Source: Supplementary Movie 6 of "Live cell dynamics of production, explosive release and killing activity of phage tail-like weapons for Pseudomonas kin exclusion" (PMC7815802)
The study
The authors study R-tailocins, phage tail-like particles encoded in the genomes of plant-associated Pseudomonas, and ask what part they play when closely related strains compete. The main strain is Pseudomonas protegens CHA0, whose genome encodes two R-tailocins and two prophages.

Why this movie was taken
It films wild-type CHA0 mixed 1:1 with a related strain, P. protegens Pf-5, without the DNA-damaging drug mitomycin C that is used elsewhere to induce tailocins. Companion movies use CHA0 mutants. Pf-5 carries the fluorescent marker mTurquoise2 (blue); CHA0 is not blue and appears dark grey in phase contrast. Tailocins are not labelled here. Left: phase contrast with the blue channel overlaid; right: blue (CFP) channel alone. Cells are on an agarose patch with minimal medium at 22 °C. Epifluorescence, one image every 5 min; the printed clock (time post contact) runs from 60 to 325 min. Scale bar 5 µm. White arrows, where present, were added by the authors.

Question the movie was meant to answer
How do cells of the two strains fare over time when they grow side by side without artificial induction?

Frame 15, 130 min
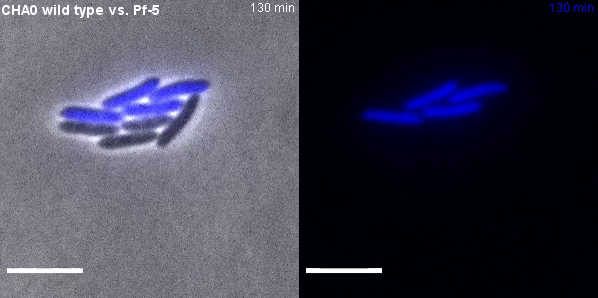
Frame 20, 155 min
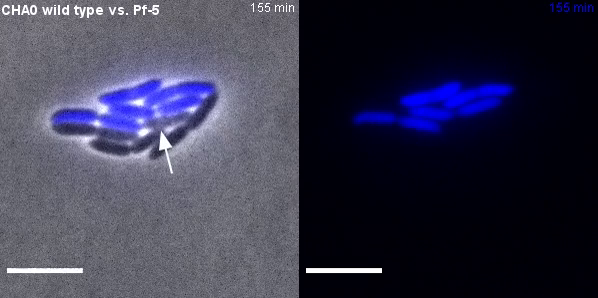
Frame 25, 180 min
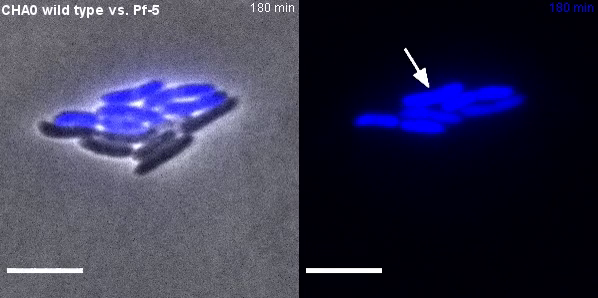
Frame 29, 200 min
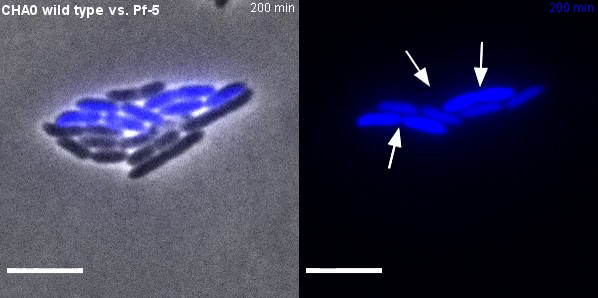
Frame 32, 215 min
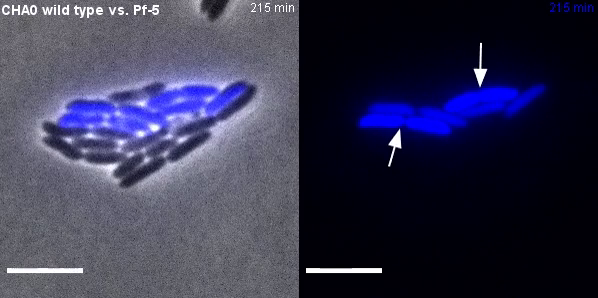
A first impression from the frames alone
Pf-5 fate follows mother-cell lineage: three sister pairs die as pairs, one pair survives. Seen: the four Pf-5 rods at 130 min yield four daughter pairs. Both daughters of three mothers stall and later lose mTurquoise2, and both daughters of the fourth grow on. Sisters empty in the same 5 min interval, including the left pair, already separate by about 150 min. Inference: fate may have been set in the mother, before septation around 150 min, so particles may have acted earlier than the obvious CHA0 fade at 150-155 min. Alternatives are shared cell state or shared position. Four lineages cannot exclude chance.

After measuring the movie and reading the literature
Sister bacteria die together, but not always
In one small colony, three of four pairs of newly divided Pf-5 sisters died as pairs and one pair lived; two of the three doomed pairs stopped growing before a division gap could be seen, but in companion movies sisters separated earlier could differ in fate or die over an hour apart.

What cannot be shown comes first. No test here dates the tailocin hit, tests whether sisters still shared cytoplasm, or separates lineage from position. The trace meant to time CHA0 fading failed.

What is seen is clear. Four Pf-5 rods at 130 min give four daughter pairs. In 4 of 4 pairs the sisters agree: three pairs stop growing and lose their blue protein, and every later survivor descends from the middle rod.

Elongation gives an earlier clock than loss of colour. All four rods grow alike until 130 min. The top rod stops at about 135 min, the right rod at about 140-145, the left lineage at about 150-155; the middle never stops. Top and right stopped with no visible midline gap, left as its gap formed. So a fate set in the mother fits two of three doomed lineages and is borderline for the third. The measurement is weak at these times, because the normally dividing middle rod also had little gap at 135-140 min. Top and right stopped 5-20 min before the CHA0 cell visibly fades; the source of the particles is unseen.

Several results go against a strong reading. The left and right pairs, not sisters, emptied in the same interval, so synchrony is not special to sisters. In Movie 7, one doomed pair stopped growing 5-10 min after its visible split and still emptied together. Among older sister pairs in the two non-induced movies, 2 of 4 agree and 2 of 4 differ: left dies and middle lives here, and one Movie 7 sister founds the survivors while the other yields two dead cells. In Movie 10, 1 of 2 traced sister pairs emptied about 95 min apart.

Fate therefore follows the latest division in the pairs counted here, but not lineage in general. A hit around the last division is my leading account (0.45, inferred). Shared position is close behind: the middle rod was enclosed, though it touched the fading CHA0 cell and so does not fit simple distance. Chance is not excluded (4 in 28 here; 3 in 15 in Movie 7). A heritable tolerant state is unlikely.

Fig. 6a outlines which cells died, and the paper counts kills per lysed cell, but no passage read discusses sisters or arrest times. The nearest opened relative is inherited immunity in phage P22 lineages. What is left is modest: one pedigree, and a reason to time attacks by growth arrest rather than colour loss.

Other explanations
1. Shared position or shielding (about 0.35). T and R on the upper rim and L on the left died; M lay inside between T/R and CHA0. Sisters are neighbours. Against distance alone: M touched the fading CHA0 cell and lived.
2. Chance (about 0.15). 4/28 = 0.14 here; 3/15 = 0.20 in Movie 7, where A1/A2 was counted as a pair although it is one generation older. Cells are not independent and movies were selected as representative, so multiplying them is not a valid test.
3. Heritable or tolerant state of M (about 0.04). Against: L and M, and B1 and B2, come from one mother each and differ; M grew like the others to 130 min.
4. Imaging artefact (about 0.01). Length, CFP and phase agree; Movie 8 shows no such losses in sampled frames.

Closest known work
Nearest opened: PMC4697819, phage P22 in Salmonella. Same: division history decides which related cells survive a phage. Differs: inherited immunity after infection, not paired death after a non-replicating toxin particle. 
PMC7815802 (source, opened): same movie and deaths, no lineage or arrest analysis found. 
PMC8092213 (opened): tailocin persistence in stationary-phase P. syringae; no pedigrees in passages seen. 
PMC9213528 (opened, but a check returned only reference-list passages; abstract): LPS sets Pf-5 sensitivity. 
PMC12694933 (not opened; abstract): single lethal hit by depolarisation.
Left as new: the pedigree of one colony and arrest times ahead of colour loss (and, for 2 of 3 doomed lineages, ahead of the visible CHA0 fade).

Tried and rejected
Watershed segmentation merged and fragmented cells. First capsule fit swapped rods; the re-initialised fit was used only where overlays held. Phase trace of the fading CHA0 cell was contaminated by neighbours and shows no step, so 150-155 rests on images. Movie 10 brightness drops in both pairs at 145->150 (e.g. 200 to 162), a likely focus or exposure change, so its CFP rise was not used to date arrest. A resistant lineage was rejected because older sisters differ. A dropped frame at 215->220 was rejected by survivor length. Movie 9 was not pedigreed.

